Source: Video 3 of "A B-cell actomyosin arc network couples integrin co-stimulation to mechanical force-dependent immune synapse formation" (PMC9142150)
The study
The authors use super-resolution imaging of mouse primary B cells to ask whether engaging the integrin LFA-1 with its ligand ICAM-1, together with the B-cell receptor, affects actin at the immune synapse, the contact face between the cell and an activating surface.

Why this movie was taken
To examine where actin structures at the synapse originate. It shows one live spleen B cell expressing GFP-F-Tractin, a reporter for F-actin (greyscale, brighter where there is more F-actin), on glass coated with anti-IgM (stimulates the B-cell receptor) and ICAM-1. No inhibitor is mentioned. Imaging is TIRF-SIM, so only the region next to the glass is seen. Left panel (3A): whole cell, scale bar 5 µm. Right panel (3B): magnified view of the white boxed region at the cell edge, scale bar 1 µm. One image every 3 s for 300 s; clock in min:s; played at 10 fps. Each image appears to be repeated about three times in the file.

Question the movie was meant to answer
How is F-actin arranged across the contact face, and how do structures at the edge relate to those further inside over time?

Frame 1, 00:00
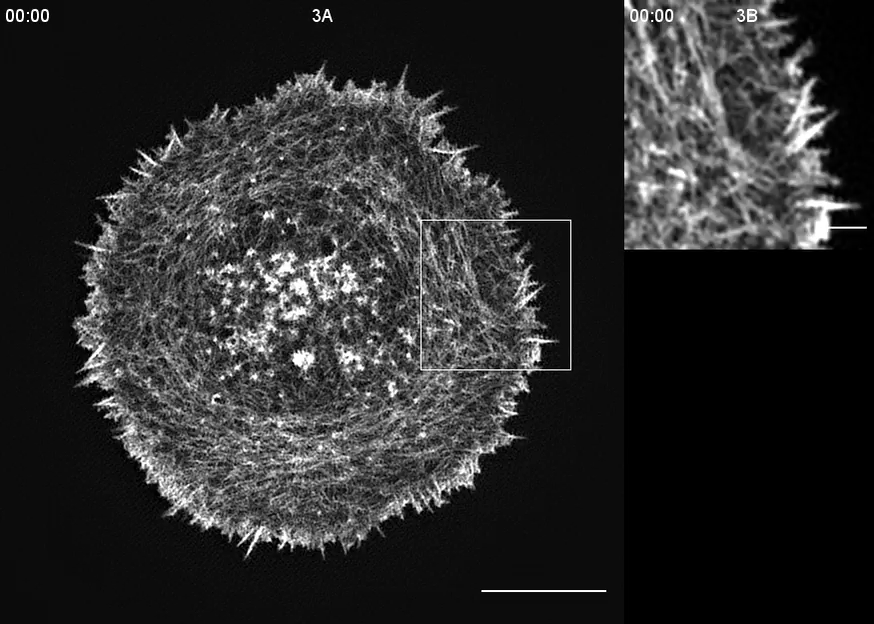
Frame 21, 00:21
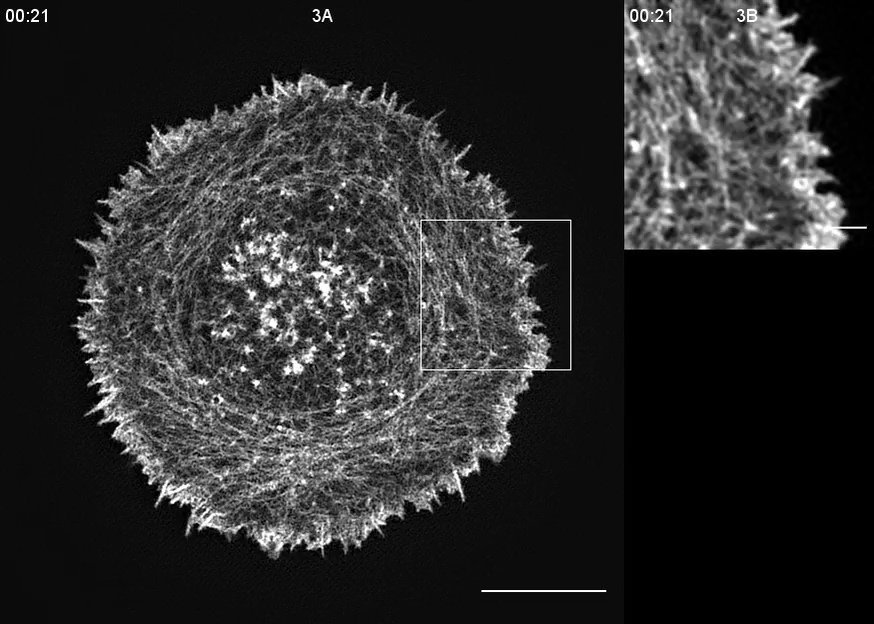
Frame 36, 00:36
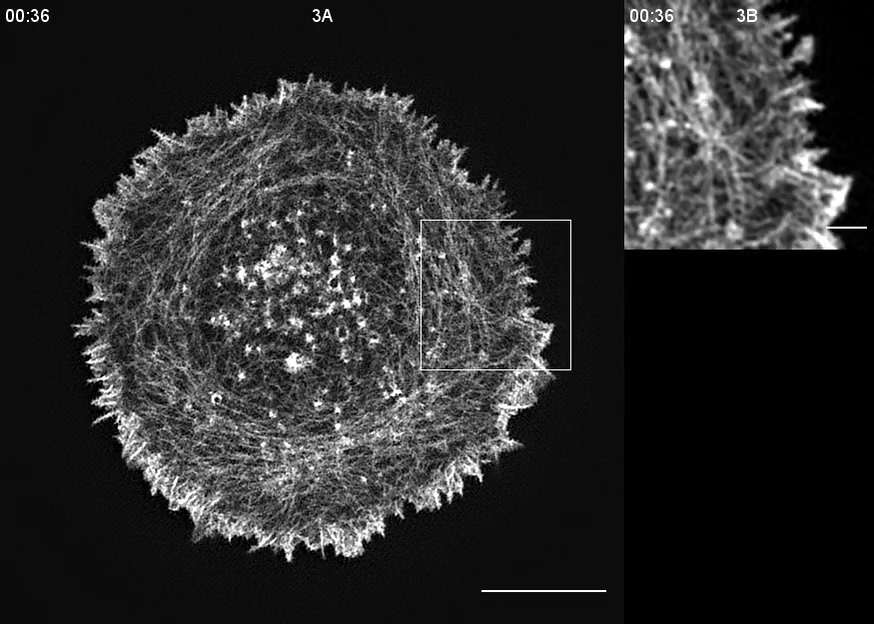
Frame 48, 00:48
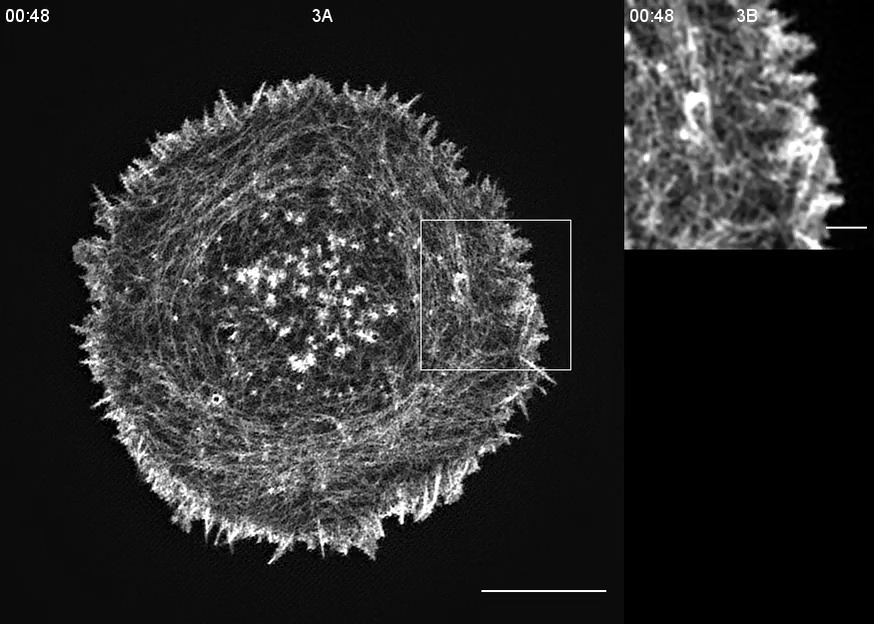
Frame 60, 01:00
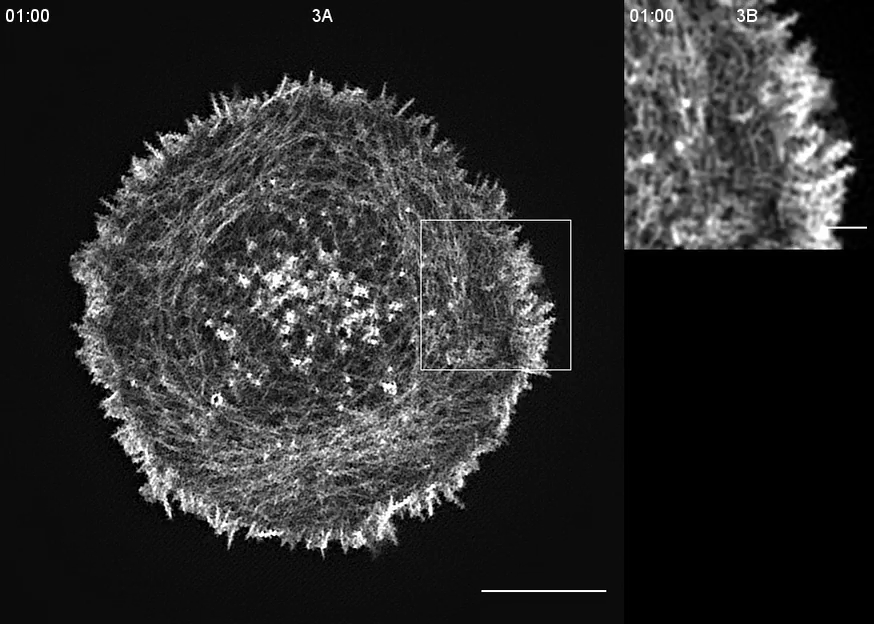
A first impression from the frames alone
One F-actin ring keeps its place for 300 s while its wall fills, fades and rebuilds. Seen: one ring about half a micrometre wide stays at the same site from first to last image, while neighbouring foci come and go within tens of seconds. Its hole fills to a nearly solid spot near 02:06–02:15 and reopens by 02:39. Its wall almost vanishes near 03:42–03:51, then regains full brightness around the same hole. Known: podosomes have a dense actin core, and actin also coats some invaginations and exocytic sites. Inference: something other than F-actin, such as an adhesion, membrane pit or docked vesicle, marks the spot and repeatedly recruits actin. The filled and empty states could be phases of one cycle. The background does not mention such a site.

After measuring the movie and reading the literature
A fixed actin ring brightens, fills and rebuilds
In one B cell on activating glass, one half-micrometre actin ring stays on the same spot for five minutes while the actin beside it flows inward, and its wall brightens, partly fills the hole, fades and rebuilds, as if something fixed marks that spot.

What the ring is cannot be settled here: there is no image of the bare glass and no membrane, antigen or coat marker. The behaviour is clear, but it is one ring in one cell, with one fill and one fade. The same test found no comparable bright ring in 0 of 5 other panels from four movies.

As the cell spreads on anti-IgM and ICAM-1, actin arcs flow inward and central foci come and go. Where the lower arcs meet the centre, a ring about half a micrometre across stands still from first image to last. Its small drift, 1.75 and -0.65 px, matches that of the fixed pattern in the cell centre, 1.7 and -0.7 px, while the arcs below stream past. A closed wall is present in 63-68% of images, against 18-24% at the next best site in this cell.

From about 108 s the wall brightens, then the centre rises from about 60 to over 200 and clears by 162 s. At 216-234 s the wall is weak and broken, and by 258 s it is bright again round the same hole. Whole-cell brightness is flat, so focus and bleaching do not explain it. Display clipping exaggerates the solid stage, but the unclipped flanks roughly double while the centre rises more, so the hole narrows or partly fills. The wall never quite vanishes.

The hole matters most. With the wall at its weakest, the centre reads 19, against 12 outside the cell. Something keeps F-actin out of the layer next to the glass. Together with the fixed position, this supports, as inference, a mark other than actin. It does not support a repeating cycle.

Fixed dark sites are common: 61 of 62 persist through both halves of this movie and 69 of 76 in Video 1B, without ICAM-1. That counts against any need for LFA-1. Bright foci do not favour the rims of the central holes (p=0.89), so being a fixed hole is not enough; the bright wall is the exception that remains unexplained.

I favour a particle, bump or stalled uptake site on the coverslip. A mostly empty centre argues against an ordinary podosome. The passages read do not describe the ring, though Fig. 2A shows it unmarked. Actin round clathrin structures with an actin-free apex and B-cell uptake foci are the nearest precedents opened. Imaging the bare glass after cell removal would be the cheapest test.

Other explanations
1. Podosome. For: half-micrometre, discrete, substrate-fixed, fluctuating. Against: centre is dark for most of the movie, filled or half-filled only from about 114 to 156 s, whereas podosomes have a dense actin core (established knowledge). No adhesion marker. About 8%.

2. Docked or fusing vesicle with an actin coat. For: size and shape. Against: 300 s at one place is long for fusion. No vesicle marker. About 5%.

3. Self-organised actin vortex or ring without an external mark. For: actin patterns of this class are described in HeLa cells (PMC5316839, abstract only). Against: does not move with adjacent flow and rebuilds round the same hole. About 5%.

4. SIM artefact or display clipping. For: clipping of up to 60% of ring pixels exaggerates the solid look, and SIM can darken beside bright points. Against: hole stays dark when the wall is weak, and unclipped flanks change too. About 2%.

5. Focus change or bleaching: rejected, cell mean flat and sharpness correlations weak.

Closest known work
Nearest opened: PMC9576739 (Yang 2022, passages). Same: branched actin partly or fully surrounds clathrin structures and leaves the apex free of actin. Differs: U2OS, HeLa and PtK2 cells, mainly electron microscopy. PMC6917489 (Roper 2019, passages). Same: B-cell contact-face actin at antigen uptake; about 3% of foci coincide with clathrin pits. Differs: dynamic, stochastic foci on membrane sheets; no lasting ring with an empty centre in the passages read.

Left as new: one B-cell example of a ring fixed for 300 s, with one partial fill, one fade and rebuilding at the same place.

Abstracts only, not opened: PMC5511353 and PMC6148028 (long-lived flat clathrin plaques, frustrated endocytosis); PMC12864879 (membrane curvature triggers FBP17/N-WASP actin nucleation on engineered surfaces); PMC5316839 (actin vortices, stars, asters in HeLa); PMC5835143 (actin-hypodense regions at NK synapses).

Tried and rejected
Focus or bleaching as cause. Hole as mere contrast beside a bright wall: it stays dark at 216-234 s. Wall bleed-through as the whole cause of the fill: explains part. All fixed dark spots recruit actin foci: negative, p=0.89. Repeat of the bright ring in other movies: negative, 0 of 5 panels. Membrane test in Video 11: not possible, one still membrane image, different cell, no F-actin, and only 237 px passed the mask. Laplacian hole count of 153 dropped because of satellites and the box line. First Video 1B hole count failed because its control was too narrow for the large holes; repeated with wider scrambling. First crops missed the ring by a coordinate error; a check returned nothing.

